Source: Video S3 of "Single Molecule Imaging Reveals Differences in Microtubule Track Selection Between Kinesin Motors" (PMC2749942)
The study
The authors use single-molecule TIRF imaging in live cells to ask how kinesin motors that carry vesicles relate to the different microtubule populations of a cell, such as dynamic and stable microtubules.

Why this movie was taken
It is a two-colour test of one motor against dynamic microtubules. A live COS cell coexpresses KHC(1-560)-3xmCit (green), a truncated, constitutively active Kinesin-1 motor tagged with three yellow fluorescent proteins, and EB3-mCherry (red), a plus-end tracking protein that labels the plus ends of growing microtubules; the rest of each microtubule is not separately labelled. The view is one panel, labelled "Merge", overlaying the two channels in a region at the cell periphery. Illumination was angled to reach about 500 nm into the cell, at room temperature (18-21°C). The printed clock runs from 0.00 to 15.00 s over 151 frames, about 0.1 s apart. No scale bar is visible and no scale is stated for the movie.

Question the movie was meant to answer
Where do the Kinesin-1 motors move in relation to the microtubules whose plus ends carry EB3?

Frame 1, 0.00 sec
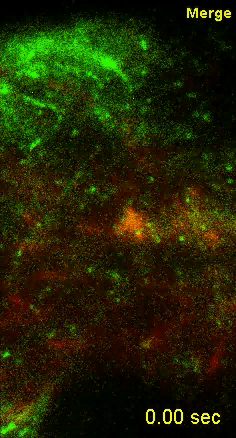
Two proteins report on different parts of the microtubule system in this living COS cell. KHC(1-560) is the Kinesin-1 motor dimer without the tail that binds cargo and folds back to inhibit it, so it is always ready to walk, hydrolysing ATP with each 8-nm step toward the plus end. EB3 recognises the freshly polymerised tubulin lattice behind a growing plus end and drops off as that lattice matures, so its comets mark only microtubules that are elongating now. The test is whether motors run along those growing microtubules or choose others, such as stable ones, which in other work carry modifications like acetylation and detyrosination.

At the start, motor is already concentrated in one peripheral lobe, as expected if unregulated motors walk outward and collect near plus ends faster than they diffuse back. Within that lobe, motors line up in short, thin streaks, probably several on one microtubule; scattered puncta elsewhere may be single motors or small groups. EB3 forms faint elongated streaks mostly away from the lobe, consistent with growing ends. A broad patch with both signals is too diffuse to be a comet and probably reflects thicker cytoplasm. Separate streaks do not yet prove separate tracks, because EB3 leaves most of each microtubule unmarked; motion must show the paths.

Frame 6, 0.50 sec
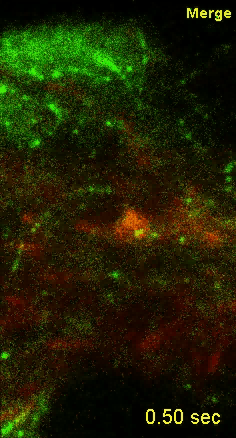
Active Kinesin-1 motors are redistributing along fixed, thin paths, as expected for processive walking on microtubules. On the curved path in the lobe, motors first form a beaded line; the line then thins while a small group stays at the bend. No bead on the straight part is seen travelling toward that group, and half a second is only about one spot width of walking, so landing and detachment explain the change at least as well as walking, and direction is open. Along the lobe's side margin, motors now trace a curved line where there had been little more than one spot, and a short row forms deeper in the cell. Several motors thus share one track, while isolated puncta that come and go probably bind briefly or diffuse.

EB3 streaks barely shift, which is unsurprising, since growing ends usually advance only a fraction of a micrometre per second. Most motor rows lie away from them, but one short row touches an EB3 patch, so half a second cannot establish separate tracks. The broad patch stays put, supporting its reading as thicker cytoplasm.

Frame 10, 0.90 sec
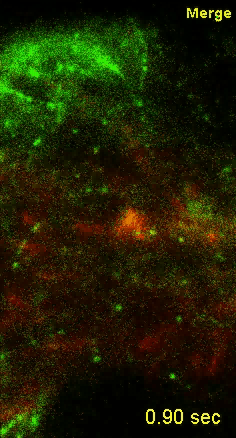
Active Kinesin-1 motors now mark a straight microtubule path in the lobe, where a beaded row fills the stretch between a bright motor cluster and the bend in about 0.2 s. It then thins, leaving motors near the cluster and a spot at the bend. The row lengthens by several spot widths in 0.1 s, whereas Kinesin-1, at roughly 0.5-1 µm/s in other work, should move less than one spot width. Probably many motors landed along the track almost together, or the track shifted within the illuminated depth; walking alone is unlikely, so the order of filling does not give the walking direction.

Motors still occupy the side-margin line, showing repeated use of one track. The short row touching an EB3 patch stays as spots on one diagonal line that passes across the patch, which looks more like a crossing than a shared microtubule. EB3 patches stay nearly fixed, and no distinct comet caps the new row. This fits motors using non-growing microtubules, but an end outside the view or illuminated depth could be missed.

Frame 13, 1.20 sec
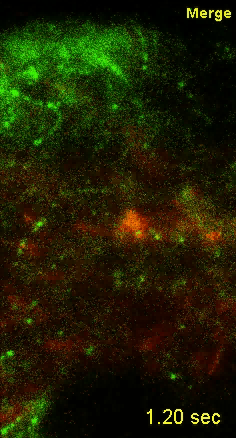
Active Kinesin-1 motors return to the same microtubule path in the lobe, and the straight row and the older curved path now look like parts of one track. The bead by the bend stays nearly in place throughout, while a bead on the straight stretch shifts in small steps away from the bend, toward the bright cluster. This is the first hint of direction: it would put the plus end toward the cluster. By 1.20 s a faint motor line continues around the bend toward a bright spot that has also barely moved. Two crossing microtubules could look similar. The fixed spots are probably paused or crowded motors, whereas other brief beads could be landing or leaving.

Motors also persist along the side margin, and deeper in the cell a faint row links the site of two earlier spots. Elsewhere, a diagonal line of spots stays close to EB3 patches, so motors are not always remote from growing ends, but proximity does not show a shared microtubule. EB3 shows no clear advance, as expected over 0.3 s.

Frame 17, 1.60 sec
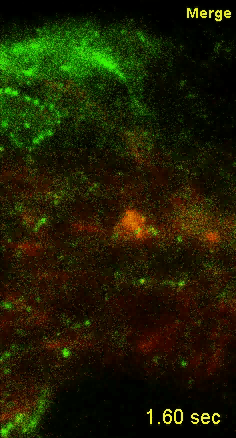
Active Kinesin-1 motors now outline one strongly curved path in the lobe. Beads fill the straight stretch, the bend and the arm running back to the bright lower spot, which draws out into a short row. By 1.50 s a further arc appears beyond that spot, so the path nearly closes into a loop. This continuity favours one bent microtubule over two crossing ones, though overlapping tracks remain possible. Most beads are too alike to follow, but one on the straight stretch again slips toward the bright cluster, supporting walking from the bend toward the cluster. No clear EB3 comet rides this path, which fits a non-growing and perhaps stable microtubule.

Motors also thicken the band along the lobe's inner edge, and a thin tail extends from its tip, while the side-margin line fades by 1.60 s. Deeper in the cell, near the cell-free gap, a motor row appears at 1.30 s and breaks into spots, running beside an EB3 streak rather than along it. EB3 patches hardly move, so neighbouring growing microtubules are not visibly drawing these motors.

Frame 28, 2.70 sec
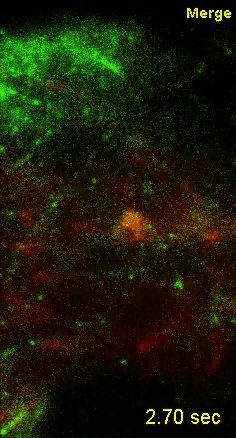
Active Kinesin-1 motors keep using the same bent microtubule in the lobe for most of this second, so it behaves as a lasting track. Motors outline the bend repeatedly until 2.50 s, then most of that signal fades by 2.70 s. One bright bead on the straight stretch and another below the bend hardly move, although a motor walking at typical speed should have gone 0.5-1 µm. These are probably paused or crowded motors, perhaps at obstacles or microtubule crossings. From 2.20 s the lower arm extends deeper into the cell, so my near-loop reading now looks less likely; the earlier arc may belong to a crossing track.

A faint EB3 streak lies beside the straight stretch without following it, suggesting a separate growing microtubule. Deeper in the cell, motors line up by 2.00 s on the upper part of the diagonal path and stay on it as beads through 2.70 s, creeping toward the lobe. The path passes close to EB3 patches at its inner end, but no comet caps it. At the margin by the cell-free gap, motors sharpen into a line amid EB3 signal, where separate tracks cannot be resolved.

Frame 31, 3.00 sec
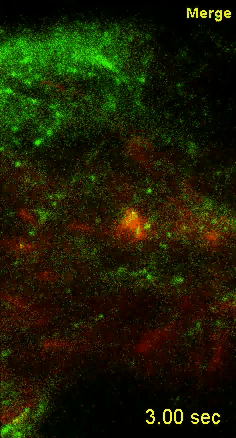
Active Kinesin-1 motors quickly reoccupy the bend in the lobe, which favours continued use of one lasting microtubule over its loss when signal faded at 2.70 s. A short arc fills by 2.80 s, breaks into spots, and by 3.00 s faint signal runs between the bend and the lower arm. The arc appears too fast for one walking motor to draw it, so several motors probably landed together or were already walking there unresolved. Two beads on the lower arm hold their places, strengthening the case for paused or crowded motors, while the bead on the straight stretch starts to slip toward the cluster, as a pause ending would look. The cluster at that end dims, probably through detachment or bleaching.

The EB3 streak beside that stretch remains, with no motor row along it. Deeper in the cell, a new motor row forms by 2.80 s where EB3 is sparse, and is still visible at 3.00 s. Both fit motors using tracks other than the nearby growing microtubules, but unlabelled lattice leaves this unproven.

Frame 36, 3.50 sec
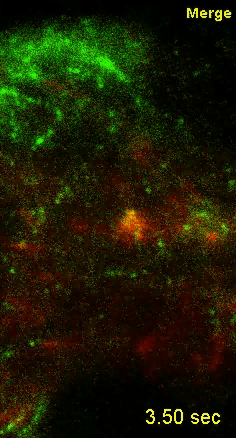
Active Kinesin-1 motors reload the bent microtubule in the lobe and give a clearer direction. The bead that had paused on the straight stretch moves more than a spot width toward the bright cluster, which brightens again by 3.10-3.20 s, so motors probably walk away from the bend and collect there. The recovery argues against bleaching as the main cause of the earlier dimming; new arrivals, or a small depth shift of the track, fit better. A spot appears at the bend from 3.30 s, probably motors landing or arriving from the lower arm. The two beads on that arm barely shift, while a separate short row forms beside it, probably on another track.

The EB3 streak alongside stays in place with no clear motor row on it. Deeper in the cell, motors on the diagonal path pass close to EB3 patches around 3.30 s, whereas the row where EB3 is sparse is still occupied. Motors therefore keep reusing tracks without visible comets, although passing near growing ends.

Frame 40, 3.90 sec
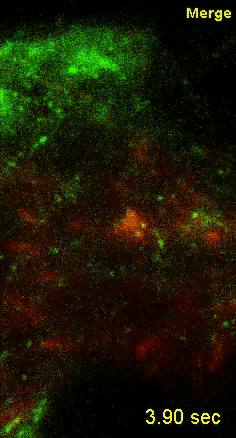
Active Kinesin-1 motors load the bent microtubule again, then leave most of it almost together. Between 3.60 and 3.80 s, beads cover the straight stretch as far as the bead at the bend. Signal appears over several spot widths in 0.1 s, so successive landings or a depth shift explain the filling, while the one bead that can be followed there keeps slipping the other way, toward the cluster. By 3.90 s the row is gone, the cluster is a diffuse haze and the bend bead has faded. Such a joint loss suggests the track left the sharply imaged depth, though detachment could contribute. The brighter lower-arm bead persists and gains a tail leading deeper into the cell, so that part probably stays in view.

Deeper in the cell, the motor row where EB3 is sparse disperses by 3.80 s. Motors on the diagonal path run crosswise to an EB3 streak, and the streak remains when they dim by 3.90 s. Their different orientations favour separate microtubules there.

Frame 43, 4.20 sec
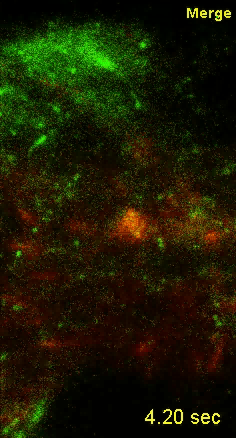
Active Kinesin-1 motors stay sparse on most of the bent microtubule in the lobe, but its fixed binding sites persist. The haze at the cluster fades. Only a short row lies next to it at 4.00-4.10 s, while a bead sharpens again near the bend. This partial return means the track was not lost at 3.90 s, and it still fits motor turnover or a small depth shift. The lower-arm bead separates into two, then rejoins as a longer, brighter streak in the same place, probably several motors held close together.

Motors also condense at the tip of the inner-edge band by 4.00 s and spread into a streak by 4.20 s, while a spot persists at the side margin. Beside the bent track, EB3 traces a faint, longer line at 4.00 s, perhaps weak binding along a growing microtubule, with no clear motor row on it. Deeper in the cell, a motor spot overlaps an EB3 streak at 4.20 s, where the diagonal motor path passes over it, so this looks like a crossing rather than shared use.

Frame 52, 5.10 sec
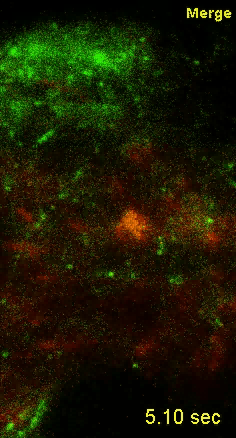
Active Kinesin-1 motors show a further sign of direction. The motor streak on the lower arm brightens and its front shifts toward the bend by 5.10 s as its deeper tail fades. This agrees with the earlier slip of a bead from the bend toward the cluster, so one polarity, with the plus end on the cluster side, now fits the whole bent track. The shift is little more than a spot width, slow for free walking, so crowding or an obstacle probably holds these motors back. Motors fill the stretch between bend and lower arm at 4.40-4.60 s, then clear. On the side margin, a motor spot walks outward to the lobe's edge.

EB3 strengthens beside the straight stretch without clear advance, although a brief motor row runs alongside at 4.40 s. Near the cell-free gap and left of the broad patch, by contrast, EB3 streaks now lie more than a spot width beyond where they began, so these ends are growing. Deeper in the cell, motors stay on the diagonal path. Another row briefly lines up end-to-end with an EB3 streak near the cell-free gap at 4.60 s, so occasional use of a growing microtubule remains possible.

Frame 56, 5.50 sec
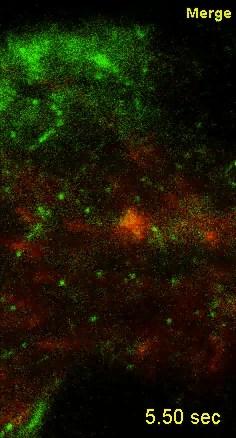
Active Kinesin-1 motors refill the bend in the lobe and again outline one continuous path into the lower arm. Two spots sit just before the bend at 5.20 s, and by 5.50 s a beaded chain rounds it and nearly meets the lower-arm streak. The chain appears too quickly to read direction from its order, but a bead on the straight stretch moves toward the cluster, as earlier ones did. The lower-arm streak recovers its deeper tail by 5.40 s, probably as new motors enter the arm from deeper in the cell behind those already crowded there.

Elsewhere in the lobe, motors extend from the edge band as a curved, beaded tail toward the side margin by 5.30 s, marking another track. EB3 sharpens between these motor paths at 5.40 s, yet no motors line up on it. Deeper in the cell, motors form a clear row on the diagonal path by 5.30 s, broken into beads by 5.50 s. It runs crosswise to nearby EB3 streaks, which favours separate microtubules there.

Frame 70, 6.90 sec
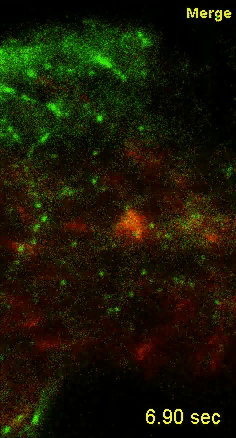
Active Kinesin-1 motors keep reusing the bent path in the lobe, and their sequence here runs from the lower arm round the bend. Motors cover the lower arm up to the bend at 5.70 s, reach from the bend through the arm and along a curved tail deeper into the cell at 6.20 and 6.70 s, and by 6.90 s a bright group has moved from the bend into the straight stretch while the link to the lower arm empties. This is what motors walking from deeper in the cell toward the cluster should do, although landings probably add to it. At 6.40 s a bright motor spot also appears just beyond the bend, off the straight stretch, so a second microtubule may pass near here and could explain pausing at the bend.

EB3 forms a small patch near the straight stretch at 6.70 s without a motor row following it. Deeper in the cell, the diagonal motor row lengthens by 6.20 s and breaks into spots; by 6.90 s one overlaps an EB3 patch that the path crosses, so this contact probably marks crossing microtubules.

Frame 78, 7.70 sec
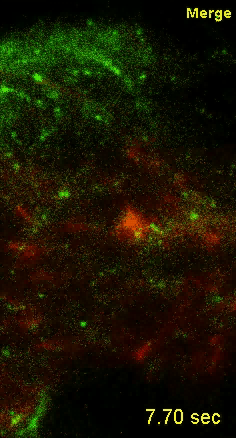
Active Kinesin-1 motors leave the bend and walk up the straight stretch. The bright group there holds as a short streak until 7.40 s but shifts by about a spot width, and by 7.70 s a bead from its side lies well along the stretch toward the cluster. The lower arm meanwhile fills in pieces until motors trace it from bend to tip. A second row meets that tip at 7.40 s, recalling the arc at 1.50 s, so either the track curls or another microtubule crosses there. By 7.70 s most of this signal has faded, while motors along the lobe's edge band spread from a compact streak into a longer curved line.

Beside the straight stretch, a bright motor spot sits at the end of the EB3 streak at 7.60-7.70 s. This is the closest contact here so far, though no motor row follows the streak. Deeper in the cell, some motor spots hold their places, including one beside the broad patch, and are probably paused. A bright spot near the cell-free gap instead begins to walk on a path that runs beside, not along, the EB3 streak there. The streaks nearest the gap have by now advanced two to three spot widths since the start.

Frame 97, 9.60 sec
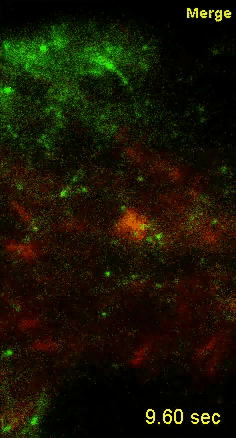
Active Kinesin-1 motors again trace one bent microtubule in the lobe, showing it has lasted as a track. Beads on the lower arm at 8.30 s become a short row by 8.60 s, and by 9.00 s motors form a smooth arc from the straight stretch through the bend and down the arm. The order, arm first and bend next, fits walking toward the cluster, and the unbroken curve swings me back toward one bent track, though a second may still cross it. The arc breaks into pieces by 9.30 s and is mostly diffuse by 9.60 s. Motors on the lobe's edge band stay, tapering into a thin tail, so that track is almost continuously occupied.

A motor spot returns near the end of the EB3 streak at 9.00 s, but again no row follows it. Deeper in the cell, single motor spots walk visibly: one near the cell-free gap advances until about 9.10 s, and another moves along a side branch toward the diagonal path. The diagonal row fills by 9.00-9.30 s and crosses an EB3 streak near its end, favouring separate microtubules. EB3 streaks near the gap continue a slow, steady advance of under a spot width in this interval, several times slower than the motors.

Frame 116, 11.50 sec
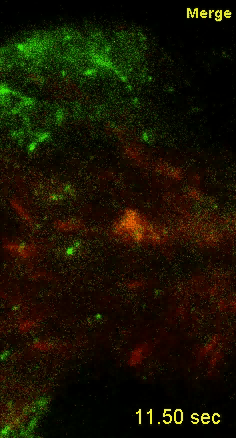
Active Kinesin-1 motors now fill two lines that meet sharply at the lower-arm tip. The second line appears as a short row by 10.20 s, and by 10.90-11.20 s it and the arm form a V. Motors on the second line move away from the junction, as those on the lower arm have done. Motors should enter a single curled microtubule by one arm and leave by the other, so two crossing or diverging microtubules, both with plus ends toward the lobe, explain the V better. A motor spot arrives at the junction by 10.60 s and then hardly moves to 11.50 s, fitting paused or crowded motors there. As the second line fades, motors refill part of the straight stretch, with a separate spot still at the bend. Motors also extend farther along the edge-band tail by 10.90 s.

Faint EB3 signal lies between these paths without a motor row following it. Deeper in the cell, the diagonal motor row passes crosswise to one EB3 streak and reaches another EB3 patch at 11.20 s, a brief contact where the paths cross. The EB3 streaks near the cell-free gap keep advancing, so they do mark growing ends.

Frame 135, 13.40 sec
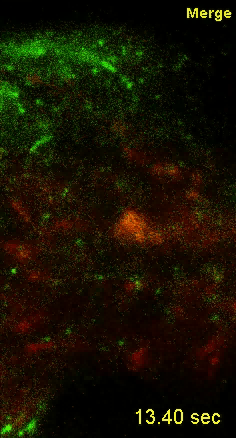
Active Kinesin-1 motors keep the lobe's established tracks in use, while one motor spot deeper in the cell gives the clearest sign of sustained walking so far. That spot, probably one motor or a small group, steps steadily toward the lobe side from 11.50 to 13.20 s, then dims. It covers about two and a half spot widths in 1.7 s, only slightly slower than other motors here and about four times faster than the EB3 streaks advance, so it is walking, not drifting. No EB3 comet lies along its path, which fits a non-growing microtubule.

In the lobe, motors bead the straight stretch at 12.40 s and then scatter, one bead moving toward the cluster, while the lower-arm streak persists and the V returns briefly. Motors on the edge band extend into a smooth arc by 13.10 s, then separate into a streak and a bead near its tip.

Near the middle of the cell region, a faint motor row recurs and ends beside an EB3 patch at 13.40 s, so occasional contact with growing microtubules remains possible. EB3 streaks elsewhere continue their slow advance.

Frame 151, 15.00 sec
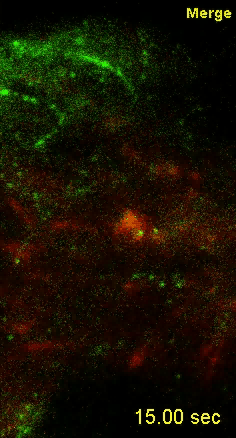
Active Kinesin-1 motors finish as they began, repeatedly loading a few lasting tracks. A thin tail reaches from the lower arm toward the bend at 13.70 s, and by 13.90 s motors trace a smooth arc from the straight stretch through the bend to the arm. The arc breaks up, then a beaded chain outlines the same route at 15.00 s. Two beads on the straight stretch move steadily toward the cluster, confirming that its plus end lies on that side. Edge-band motors also form a long arc, and no EB3 comet clearly caps either track.

Deeper in the cell, motor spots line up from beside an EB3 patch and extend away from it between 14.20 and 15.00 s. The spots already there hold their places while others appear, which fits successive landings or paused motors better than walking. Other spots persist at the broad patch's margin, probably paused motors.

Motors therefore mainly use tracks without visible comets, consistent with selective use of non-growing, perhaps stable microtubules. EB3 streaks left of the broad patch and near the cell-free gap have each advanced about five spot widths since the start, so the movie does confirm growing ends there; stability itself is unlabelled.

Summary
Tailless Kinesin-1 is always active, binding microtubules and walking toward plus ends. EB3 binds new lattice behind growing ends. From 0.00 s, motors were concentrated in one peripheral lobe, and their walking explains why: on the bent path they move from deeper in the cell round the bend toward the cluster, on a long diagonal path deeper in the cell they move toward the lobe, and at the side margin they move out to the lobe's edge. Plus ends on these tracks therefore point into the lobe. Motors loaded a few lasting tracks throughout: the edge band, the bent path (outlined at 1.60, 9.00, 13.90 and 15.00 s), the diagonal path, and a line near the cell-free gap. Rows often filled within 0.1-0.2 s, too fast for walking alone, so landings or depth shifts probably contributed.

EB3 streaks left of the broad patch and near the cell-free gap advanced steadily, about five spot widths in 15 s, while the broad patch and other fixed spots stayed put. This slow growth took several seconds to show. Motors moved at about 1.5-2 spot widths per second, four to six times faster. Both signals dimmed with time, probably by bleaching.

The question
Largely answered for the tracks in view. Kinesin-1 runs mostly on microtubules without a visible EB3 comet. Motors fill the diagonal path and the line near the gap again and again, but are several times rarer along the paths swept by EB3, and are most frequent there where the diagonal path crosses. Rows crosswise to EB3 streaks (5.50, 9.30 s) and contacts at 4.20 and 6.90 s fit such crossings. Contacts at 7.60-7.70 s were brief, and a row lined up with a streak at 4.60 s, so occasional use remains possible. Unmarked lattice and tracks ending out of view prevent full proof. Preference for stable microtubules is an inference here; stability was not labelled. In U2OS cells, a non-walking Kinesin-1 mutant selects stable, acetylated microtubules, and about 93% of the decorated ends carried no EB3 comet [PMC9998657].

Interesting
1. Motors fill and leave the bent path in bursts (0.90, 3.80-3.90 s). Binding may be cooperative, or the track may move in depth. I am confident of the bursts, unsure of the cause. Labelling tubulin alongside the motors, at two illumination depths, would separate these.

2. Motors stall at fixed sites on the lower arm and at the bend, some for about 2 s, while others walk. At the lower-arm tip, motors move away along both arms of a V, so two microtubules probably cross or diverge there. Crossings, bound proteins or lattice damage could stall motors; rapid exchange could look similar. Confidence is good for lasting sites, moderate for stalling. Sparse motor labelling with faster imaging, then staining for tubulin and MAPs, would test this.

3. Long-used tracks are often curved, as stable microtubules are in other cells [PMC9998657]. Curvature or tubulin modification might favour motors, or bound motors might themselves stabilise or bend the lattice. Confidence is low. Imaging the same cell, then staining for acetylated and detyrosinated tubulin, and comparing low motor expression or a non-walking mutant, would test this.

